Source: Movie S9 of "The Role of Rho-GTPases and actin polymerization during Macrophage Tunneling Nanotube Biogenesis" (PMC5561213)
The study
The authors use cultured mouse macrophages (RAW/LR5 cell line) to ask which actin-regulating signals are involved in making tunneling nanotubes, which are long thin membrane tubes, lifted off the substrate, that connect two cells. They count and measure thin cell extensions with and without inhibitors of the Rho GTPases Cdc42 and Rac1.

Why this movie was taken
It is the vehicle control (DMSO, no inhibitor) for the inhibitor movies. Cells stably express GFP-CAAX, which labels the plasma membrane. They were attached for 30 min, kept about 4 h in growth medium with DMSO, then filmed live at 37 °C. Left panel: DIC. Right panel: GFP of the same field, apparently in inverted grey (darker means more signal). One frame every 10 s for 10 min (61 frames); no clock is printed. The black bar at lower left is unlabelled; the matching figure uses a 5 µm bar.

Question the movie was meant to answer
In control cells, do long thin protrusions appear during the recording, and if so where, how long do they get, how fast, and how long do they last?

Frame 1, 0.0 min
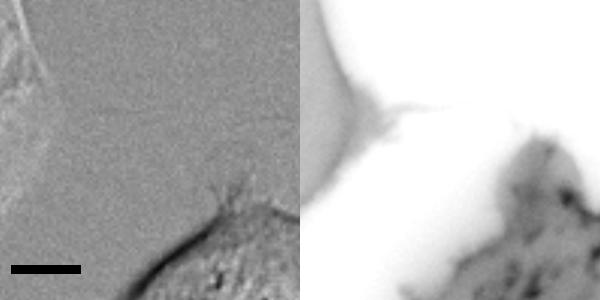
Two mouse macrophages face each other across a gap, and the question is whether either will build a thin membrane bridge to the other. Macrophages constantly remodel their cortex: Rac1 generally drives branched actin that pushes out sheets and ruffles, while Cdc42 is linked to narrow, actin-filled protrusions. A tunneling nanotube could arise from such a protrusion reaching a neighbour, or from a tether drawn out as two touching cells separate. With only DMSO present, these pathways should be working normally, so this movie sets the baseline for the inhibitor experiments. GFP-CAAX reports membrane, not actin or GTPase activity.

Both cells are already protruding at the start. The upper-left cell tapers into a pointed process with a few fine projections, the longest reaching roughly 6 µm into the gap if the bar is 5 µm. It fades before meeting the neighbour, so no connection is visible, although a very thin or out-of-focus part could be missed. The lower-right cell extends a broad, blunt lobe with short, faint spikes at its tip; its weak DIC contrast suggests a thin lamella or ruffle. Its dense GFP patches are probably membrane folds or internal vesicles. Whether any projection is growing or retracting cannot be judged yet.

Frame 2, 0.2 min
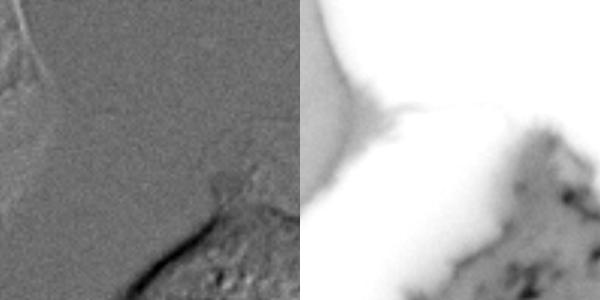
The lower-right macrophage is reshaping its front within a single 10 s interval, which supports the earlier suggestion that its lobe is a thin ruffle or lamella. In GFP-CAAX, the blunt lobe becomes more pointed: its left margin draws in by about 1 µm (if the bar is 5 µm) while membrane spreads outward on the opposite side, leaving a paler area bounded by a thin rim. In DIC, a small rounded flap now occupies the spot where short spikes stood. Branched actin assembling in one part of the sheet while another folds or withdraws would probably explain this. Vertical movement through the focal plane could also contribute, so this need not be net advance.

The upper-left cell keeps its tapered process and fine projections. The longest looks fainter, with only a trace of signal farther into the gap, so neither growth nor retraction is established. No continuous membrane bridge is resolved.

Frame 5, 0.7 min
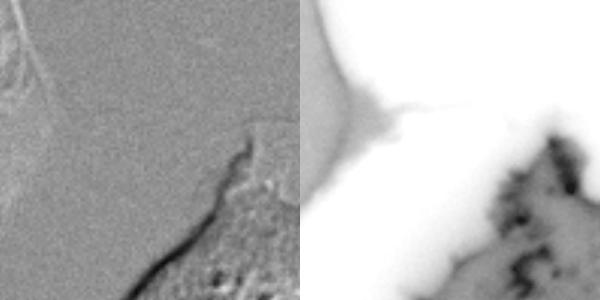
The lower-right macrophage is turning its thin front lobe into folded ruffles rather than extending it toward the neighbour. The pale flap on the far side first fills with GFP-CAAX signal, then narrows by 0.7 min as a dense patch at its base lengthens into a band reaching the tip. Along the margin facing the gap, a small rounded fold at 0.3 min gives way to a dense edge at 0.5 min and then a broader, jagged cluster. DIC shows a strong edge appearing along the same margin, so the sheet has probably thickened or lifted. Doubled or edge-on membrane would explain the denser signal. Rac-driven branched actin, with some myosin pulling, could cause this, but neither is labelled. Macropinocytosis is possible, though no cup is seen closing.

The upper-left cell's longest projection persists, and its outer part is easier to trace into the gap. With so faint a tip, this could be better focus rather than growth. It still ends short of the neighbour.

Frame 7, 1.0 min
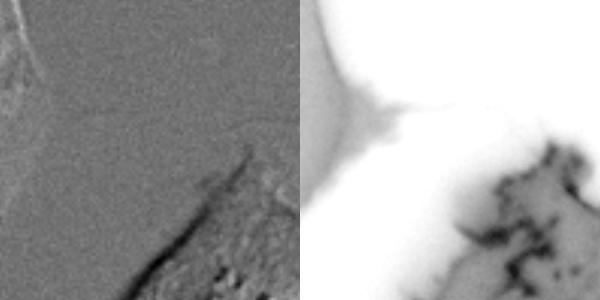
The lower-right macrophage pushes membrane into the gap again, so my earlier view that its front was folding rather than extending holds only for the previous interval. Where the jagged cluster stood, a pale GFP-CAAX flap spreads outward about 2-3 µm in 20 s (if the bar is 5 µm), faster in the first 10 s than the second. DIC shows a faint extra contour there. Branched actin is probably driving a thin, partly lifted sheet.

Meanwhile, dense signal at the flap's base sharpens into a pointed edge and links with inner folds into a branching network. That spike is more likely a fold seen edge-on than a filopodium. The band on the opposite side breaks up, so folds form and relax within tens of seconds.

The upper-left cell's longest projection persists without clear growth. A faint DIC line runs along part of the same path, supporting a real structure, but no continuous bridge is resolved.

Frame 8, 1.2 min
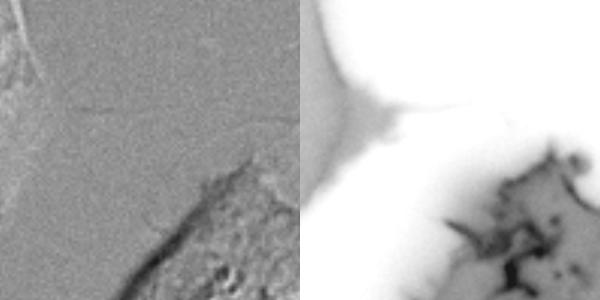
The lower-right macrophage now has a narrow, dense spike where the flap stood, and its tip sits about 1 µm farther into the gap than 10 s ago (if the bar is 5 µm). A faint DIC line appears at the same place. That makes my reading of it as only an edge-on fold less secure. Bundled actin may be pushing out a finger, or the flap may be collapsing against its own rim and leaving a stiff ridge. The flap's pale GFP-CAAX signal becomes more diffuse as the spike sharpens, which fits collapse but also a sheet lifting out of focus.

Farther along the front, the jagged margin smooths into a straighter rim ending in a small point, and the flap on the far side shrinks to a rounded knob, probably a ruffle folding back.

The upper-left cell's long projection is crisper in both channels but not clearly longer, so better focus is likelier than growth. It still has no visible link to the neighbour.

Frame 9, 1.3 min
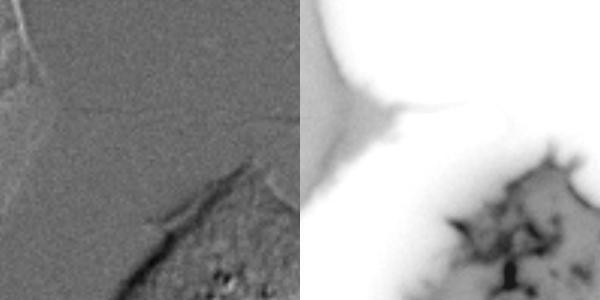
The lower-right macrophage is pulling its front protrusions back into folds, which favours the collapse reading of the spike facing the gap. In GFP-CAAX that spike becomes a short, broad-based triangle, with its tip slightly closer to the cell. In DIC, a sharp ridge with a second contour now runs along the same margin, so the cell has probably lifted or doubled its thin sheet there. A lasting, elongating filopodium looks less likely. At the tip of the lobe, the rounded knob collapses within 10 s into a narrow stub beside the existing point, probably a small ruffle folding closed or turning edge-on.

The upper-left cell's long projection shows no clear growth. Beyond its visible end, a very faint curved membrane trace now bends toward the neighbour's lobe, longer than the smudge seen 10 s earlier. This may be the projection's outer part drifting through focus, but the gap between the segments leaves a connection unproven.

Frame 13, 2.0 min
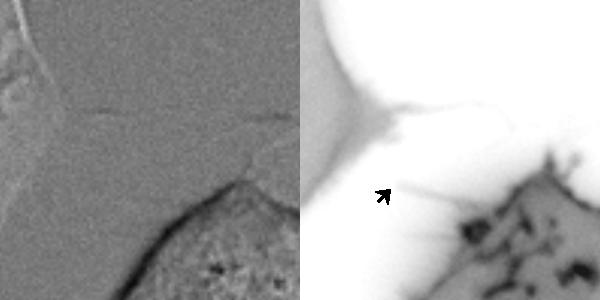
The lower-right macrophage now sends long, thin protrusions into the gap while the flap beside them collapses. The arrow marks one that is absent in GFP-CAAX at 1.7 min, about 6 µm long at 1.8 min, and roughly 1 µm farther out at 2.0 min (if the bar is 5 µm). Six micrometres within 10 s would be fast for filopodial actin assembly, so some of it may have swung into focus; the slower second step is more plausible as true elongation. Its tip lies beyond the flap's earlier reach, making a simple retraction fibre unlikely.

A second thread emerges at 1.5 min, reaches 4-5 µm, then pivots and fades, as a fibre free of the substrate would. The dense spike shortens into a ring and then a compact patch, probably a folding ruffle or closing macropinocytic cup.

The upper-left cell's projection now looks nearly continuous with the curved trace, so that trace probably is its outer part. No thread visibly joins both cells.

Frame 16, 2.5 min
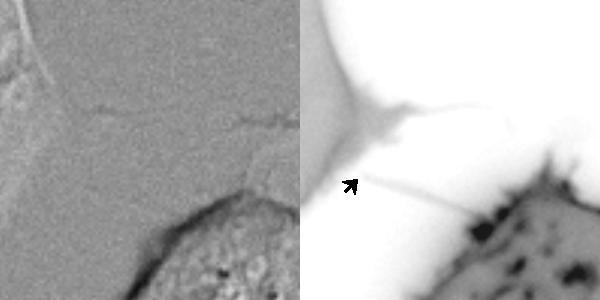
The lower-right macrophage keeps lengthening its marked protrusion, and the steady pace now makes true growth convincing. The tip advances roughly 1-1.5 µm in each 10 s step, taking the thread from about 6.5 to 10 µm (if the bar is 5 µm). That is near 7 µm/min, brisk but plausible for bundled actin pushing at a filopodium-like tip, though actin is unlabelled. The thread stays straight, while its base shifts slightly toward the dense patch. It points at the upper-left cell's flank, but about 2 µm of gap remains, so this is a candidate precursor rather than a nanotube.

Its thinner neighbour, which met no other cell, swings toward the cell's side, shortens and disappears by 2.5 min, so not every thread is sustained. The ring beside the base becomes a solid patch and a second appears next to it, which favours crumpling ruffles over an open macropinocytic cup. The inner fold network also breaks into separate spots.

The upper-left cell's projection persists, but its curved outer part fades again.

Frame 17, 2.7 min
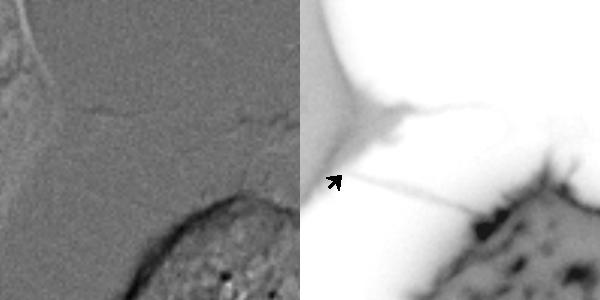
The lower-right macrophage has grown its marked protrusion almost to the upper-left cell's flank, so first contact may be close. In this 10 s step the GFP-CAAX thread gains about 1-1.5 µm, reaching roughly 11 µm (if the bar is 5 µm), with no slowing as it nears the neighbour. Continued tip growth, probably by bundled actin, fits this better than focus drift, because the thread stays straight and keeps the same heading. The remaining gap is under about 1 µm. The neighbour's edge is blurred there, so the tip could be touching it or passing above or below. Even contact would not show membrane fusion or an open channel, so this remains a candidate precursor.

The upper-left cell sends out no visible process to meet the tip, so this extension looks one-sided. At the thread's base, the two dense patches merge into one elongated mass, probably ruffles folding together. The upper-left cell's own projection persists without clear growth.

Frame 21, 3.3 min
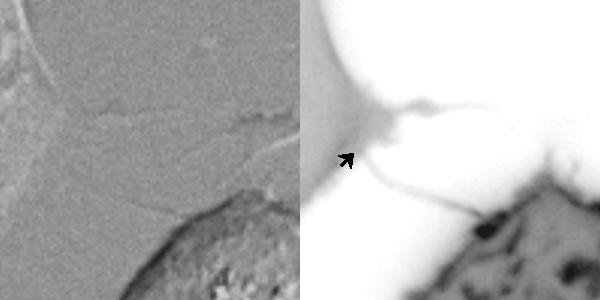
The lower-right macrophage's marked protrusion has now apparently reached its neighbour and stopped lengthening, so its tip seems to be held or blocked there. From 2.8 to 3.0 min the GFP-CAAX thread meets the upper-left cell's flank, where a dense spot briefly appears, perhaps overlapping membranes. By 3.2 min its end has moved about 2 µm along that flank toward the tapered process (if the bar is 5 µm), and the outer part has bent into a curve that persists at 3.3 min. A faint DIC line follows part of the thread.

Its path length stays near 11 µm, so the tip probably slid or was carried along the neighbour's surface while the shaft flexed. The curve argues against a taut tether. Adhesion is likely, but fusion or an open channel is not shown.

Meanwhile the upper-left cell's tapered front becomes blunter, leaving a swelling on its long projection, probably membrane or cytoplasm left behind or moving outward.

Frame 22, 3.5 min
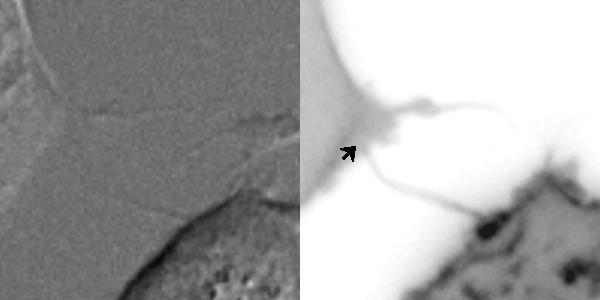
The lower-right macrophage's marked protrusion stays attached, or at least closely apposed, to its neighbour for another 10 s, which strengthens the case for a held tip. The GFP-CAAX thread still reaches the upper-left cell's flank. Its end has moved less than about 0.5 µm toward the tapered process (if the bar is 5 µm), so the earlier sliding has nearly stopped. The shaft is bending more sharply: its outer third now runs more steeply to the flank, while the inner part stays straight and its base stays beside the dense patch.

A flexible, slack fibre pinned at both ends would bend this way, perhaps compressed by continued actin assembly or dragged by the neighbour's moving surface. Neither cell is visibly pulling it taut, and continuity between the cells remains unproven.

The upper-left cell's flank becomes slightly lobed below the contact, probably local membrane remodelling. The swelling on its own projection stays put, giving no support for outward transport. The projection's curved outer part is faintly visible again, probably through focus.

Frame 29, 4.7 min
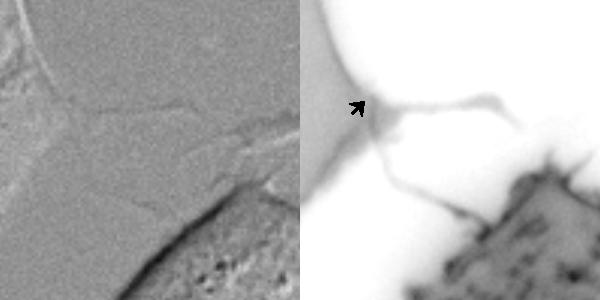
The lower-right macrophage resumes lengthening its marked protrusion, now along or over its neighbour's front, so my view of a tip held in place was only temporarily right. The GFP-CAAX thread's end stays nearly fixed until 4.0 min. By 4.3 min it can be followed across the upper-left cell's tapered front, and by 4.7 min its path reaches roughly 14 µm (if the bar is 5 µm). Continued actin assembly with surface contact would explain this crawl better than fusion, since the thread remains distinct where the cells overlap. The neighbour's moving surface could also draw it along.

The dense patch at the base shrinks while a small swelling appears on the nearby shaft; unfolded membrane may be feeding the thread. Elsewhere, its ruffles become a rounded flap and a new thin spike.

The upper-left cell gains a second swelling on its own projection, about 3 µm beyond the first, at 3.8 min. Both are present for some 40 s while the inner one fades and the outer grows and drifts to a kink, also seen in DIC, about 5 µm from the first swelling's place. Membrane is therefore being redistributed along the projection, rather than one swelling travelling outward.

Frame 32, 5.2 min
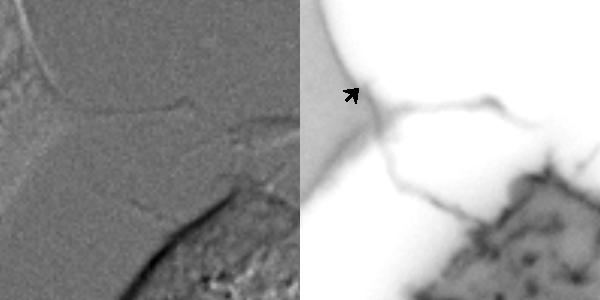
The lower-right macrophage keeps feeding its marked protrusion across the neighbour, but more slowly than when it crossed open space. The GFP-CAAX thread's end advances about 1 µm in 30 s (if the bar is 5 µm), roughly 2 µm/min against the earlier 7, giving a path near 15 µm. The line across the upper-left cell's front now reaches that cell's far margin, where a nub enlarges. The neighbour already had a small point at this spot, so the nub alone does not prove that the thread's tip has emerged there. The thread stays distinct across the overlap, so it probably passes over or under the neighbour without merging, though fusion at one point cannot be excluded. Friction with that surface could explain the slowing.

The swelling near the base stretches outward along the shaft by about 1-1.5 µm and thins, consistent with stored membrane being paid into the thread. The bend in the gap sharpens to a kink, so the fibre is still not taut.

The upper-left cell's web of membrane at its tapered front shrinks. The outer swelling on its projection stays at the kink, while the projection's end becomes traceable closer to the lower-right cell's shoulder.

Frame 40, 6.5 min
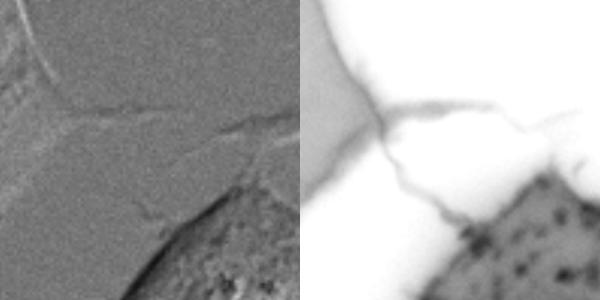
The lower-right macrophage keeps its marked protrusion in contact with the neighbour, now nearly four minutes after first apparent contact, but its tip can no longer be identified. From 5.3 min the part overlapping the upper-left cell comes to lie along that cell's far margin and blends with it. A small bump slides about 1.5 µm along the margin by 6.5 min (if the bar is 5 µm), which could be the tip or the neighbour's own ruffle. The thread grows wavier, in DIC as well, so it remains slack. At its base, GFP-CAAX-labelled membrane gathers into a rounded mass by 5.8-6.0 min, then becomes ragged, with a thickened shaft beside it at 6.5 min. That could be membrane supplied to the thread, or shaft bunching up as it is drawn back. Meanwhile, the adjacent flap flattens into the edge.

The upper-left cell's projection runs straight to the lower-right cell's shoulder at 5.5 min and may touch it. By 5.8-6.2 min its end has kinked away and continues as a faint trace along a thin DIC line from a third process, visible at the far side since the start. Any contact with the shoulder was therefore brief. Its swelling breaks into two, and the stronger one ends about 3 µm back toward its own body by 6.0 min, so membrane moves both ways along the shaft.

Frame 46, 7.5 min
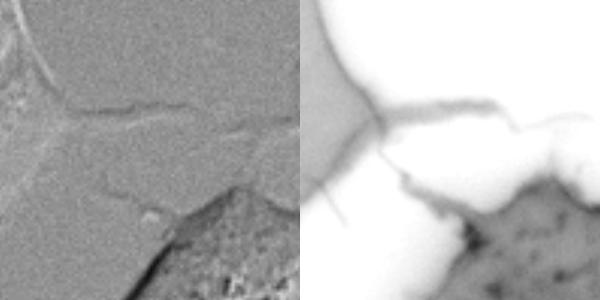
The lower-right macrophage broadens the root of its marked protrusion into a small sheet, so the connection is being remodelled rather than extended. From 6.8 to 7.2 min GFP-CAAX-labelled membrane spreads into a pale triangular web about 3-4 µm up the shaft (if the bar is 5 µm). By 7.5 min the web narrows to a ragged-edged, thickened band ending in an abrupt step, beyond which the outer shaft is thin and fairly straight. Branched actin may have driven a brief lamella along the shaft, with membrane then folding onto it. Thinning of the outer part could mean stretching or membrane drawn inward. It still reaches the neighbour's flank.

The nub on the far margin fades by 7.3 min, so calling it the tip now looks weaker; alternatively, the tip withdrew.

The upper-left cell thickens its own projection outward, and its lower flank gains a spike about 3-4 µm long by 7.2 min, which then pivots freely.

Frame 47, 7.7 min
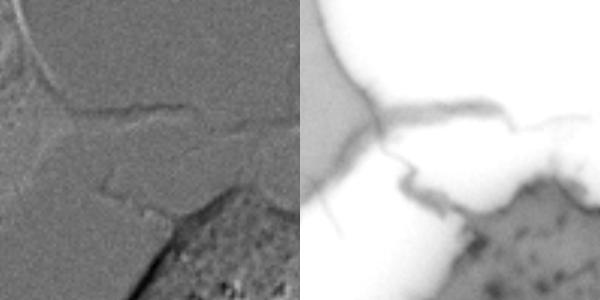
The lower-right macrophage's marked protrusion buckles while its far end stays against the neighbour, so the thread is slack or under compression. The outer shaft, fairly straight 10 s ago, now folds back on itself in a tight S-shaped kink about 1 µm across (if the bar is 5 µm) where it meets the thickened band. DIC shows the same hook, so this is a real bend. The thinner outer part was therefore probably not being stretched, an option I raised in the last note.

With both ends nearly in place, the path across the gap has lengthened by perhaps 1-2 µm. Actin assembling from the base, or shaft sliding back from over the neighbour, could supply it. Twisting actin cores buckle filopodia in other cells, but actin is unseen here.

Near the root, the dense GFP-CAAX patch shrinks, while a small rounded ruffle bulges from the far shoulder of the lobe. The upper-left cell's free spike pivots again; its long projection barely changes.

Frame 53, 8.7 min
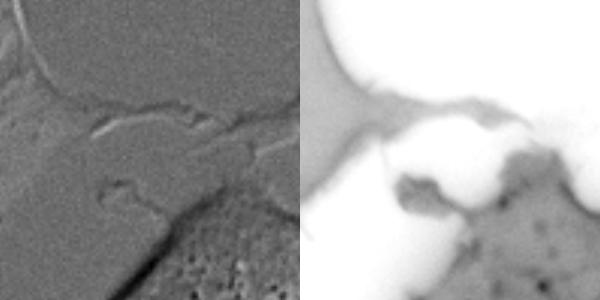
The lower-right macrophage turns its marked protrusion from a fine fibre into a broad paddle on a stalk, joined or nearly joined to the neighbour by a much thinner strand. The S-shaped kink folds up by 7.8-8.0 min, concentrating GFP-CAAX in a dense patch. That patch then spreads by 8.7 min into a flap roughly 3 µm wide (if the bar is 5 µm). Branched actin probably opened the folded membrane into a sheet, perhaps using membrane drawn back from the tip.

The outer shaft bows at 8.2 min, is hardest to follow at 8.3 min, and by 8.7 min is a faint, straighter strand from the neighbour's flank, traceable to within about 1 µm of the paddle. The link has thinned, but no break is seen. The line across the neighbour's front disappears by about 8.3 min; withdrawal of the overlapping part is likely.

From 8.3 min the lower-right cell also pushes out a second lobe, about 1.5 µm in 20 s, toward the neighbour's long projection. The upper-left cell meanwhile spreads its front into the thickened base of that projection. The two fronts are converging as sheets, but no contact between them is clear.

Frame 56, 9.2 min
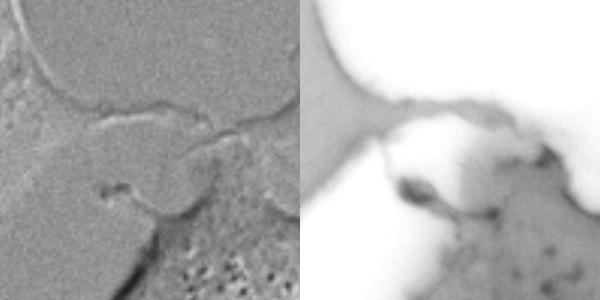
The lower-right macrophage is now closing the gap with a second, broader front: its new lobe spreads as a thin sheet toward the neighbour's long projection. Pale GFP-CAAX signal advances nearly 3 µm sideways in 30 s (if the bar is 5 µm), at a steady pace of about 0.9 µm per 10 s, and also fills the space below that projection. Branched actin, probably Rac-driven, would fit this speed and shape. By 9.0 min a thin rim appears continuous from the projection's tip to the lobe's shoulder, so the two cells probably touch, though overlap at different heights could look the same. DIC also shows the edge of the third process meeting the same spot, so three cells may be converging here. By 9.2 min the projection's end is blunter and the shoulder carries a dense patch, probably folded membrane.

The marked protrusion's paddle folds back into a compact, dense knot by 9.2 min, so the sheet was short-lived. The fine strand from the neighbour's flank now clearly reaches it, so the link survives as a thin strand joined to a thick stalk. Neither contact shows that the cells have fused.

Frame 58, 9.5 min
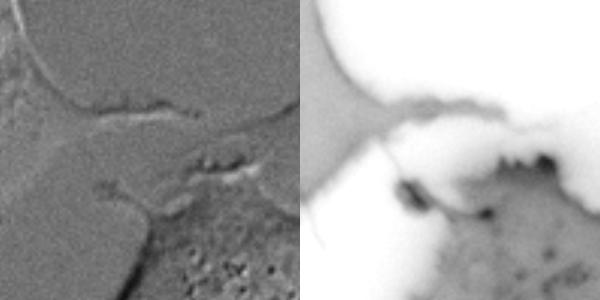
The lower-right macrophage is folding its second front back instead of consolidating it against the neighbour, so the broad contact proposed at 9.2 min was at best brief. The pale GFP-CAAX sheet below the upper-left cell's projection clears over 20 s, and the shoulder's dense patch broadens into a jagged ridge about 2-3 µm back from the sheet's former reach (if the bar is 5 µm). DIC shows strong relief along that ridge, as expected of membrane lifting into a ruffle. Loss of branched actin support with myosin pulling could cause this. A faint outer DIC contour remains beyond the ridge; it could be leftover thin sheet of this cell or the edge of the dim third cell.

The upper-left cell's projection straightens and its end draws back about 1 µm. A very faint trace continues beyond it, close to where the third process ran between 6 and 8 min. That process is now a likelier source than a tether left by separating membranes, though either would look similar.

The marked protrusion's knot persists, and the fine, straight strand still appears to join it to the neighbour's flank. That thread-like link has therefore outlasted the sheet contact.

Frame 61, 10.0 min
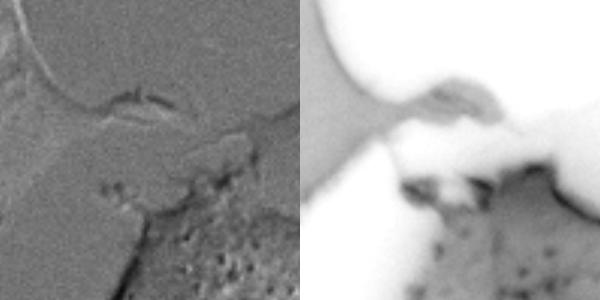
The lower-right macrophage is absorbing the root of its marked protrusion into its ruffling front, while the fine strand beyond still appears to link it to the neighbour's flank, though faintly. The GFP-CAAX patch at the stalk's base spreads into a dense wedge by 9.7 min and sharpens afterward. With the knot opposite, it frames a pale hollow, probably between two raised folds; a macropinocytic cup is possible, but none closes here. On the adjoining lobe, the jagged ridge smooths into a dense rim, while DIC shows a clearer contour farther out. That may be a thin sheet of the same cell or the spreading edge of the dim third cell.

The upper-left cell opens its projection into a curved flap, roughly doubling its width with no clear gain in length, as expected if branched actin spreads it sideways.

In this control pair, then, a thread grew mainly between 1.8 and 2.8 min to about 11 µm, and the link apparently lasted, heavily remodelled, to the end. Its maturation into an open nanotube is not shown.

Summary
Macrophages keep converting membrane among sheets, folds and threads, probably through Cdc42- and Rac1-regulated actin, although only membrane (GFP-CAAX) is labelled here. For the first 1.3 min the lower-right cell spread and folded ruffles, while the upper-left cell held a thin projection about 6 µm long (5 µm bar, which agrees with a labelled, wider recording of the same cells, Movie S8). At 1.8 min the lower-right cell extended a thread that lengthened steadily and apparently reached its neighbour's flank by about 3.0 min. The thread then bent and stayed slack. From 4.2 to 5.2 min it could be followed across the neighbour's front, to a path of 14-15 µm, but this part then blended with the neighbour's margin and was gone by 8.3 min. From 6.8 min the root widened into a web, and the shaft kinked at 7.7 min, opened into a paddle by 8.7 min and refolded into a knot by 9.2 min. A faint strand still appeared to join the cells at 10 min. A second, broader front approached the upper-left cell's projection around 9.0 min and soon folded back, while that projection became a flap. A dim third cell, mostly outside this field, also sent a process to the same spot.

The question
The movie answers this partly. Yes, control cells made long, thin protrusions. The marked one arose from the lower-right cell's ruffling front: absent at 1.7 min, 5-6 µm at 1.8 min and 11 µm by 2.7 min, growing near 7 µm/min (1.8-2.7 min frames). Its first appearance was faster, or partly a focus effect. It persisted about 8 min, thread-like until about 6.5 min and then heavily remodelled (3.5, 7.5 and 10.0 min). A neighbouring thread of 4-5 µm that met no cell lasted about 1 min. In J774 macrophages, too, filopodia without a contact retracted within 2 min, and 95% were under 8 µm [PMC3791455]. The upper-left projection predates the recording. Full lifetimes, suspension above the substrate, an open channel and typical frequency remain unknown from one pair and one focal plane.

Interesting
First, the thread stayed slack and buckled while apparently attached (3.0-3.5 and 7.7 min). Continued actin assembly, inflow of shaft or twisting of its core, which buckles filopodia in other cells [PMC8960877], could compress it. The bending is clear; its cause is a guess. Imaging F-actin with fast 3D microscopy, then cutting the thread by laser, would test this.

Second, both thin processes became sheets: the marked thread at 6.8-8.7 min and the upper-left projection by 10 min. A local switch from bundled to branched actin could explain this; in neuronal cells, Arp2/3 activity limits nanotubes [PMC10711657]. The shape change is well supported, the switch is not. Rac1 and Cdc42 biosensors, with acute Arp2/3 inhibition, could test it.

Third, membrane was redistributed along the upper-left projection: a second swelling grew farther out as the first faded (3.8-4.7 min), then signal returned toward the cell body by 6.0 min. Because two swellings coexisted each time, flow between membrane reservoirs fits better than one travelling cargo. I have good confidence in the redistribution and low confidence in its cause. Photoactivated membrane and vesicle markers, imaged faster, would distinguish these.

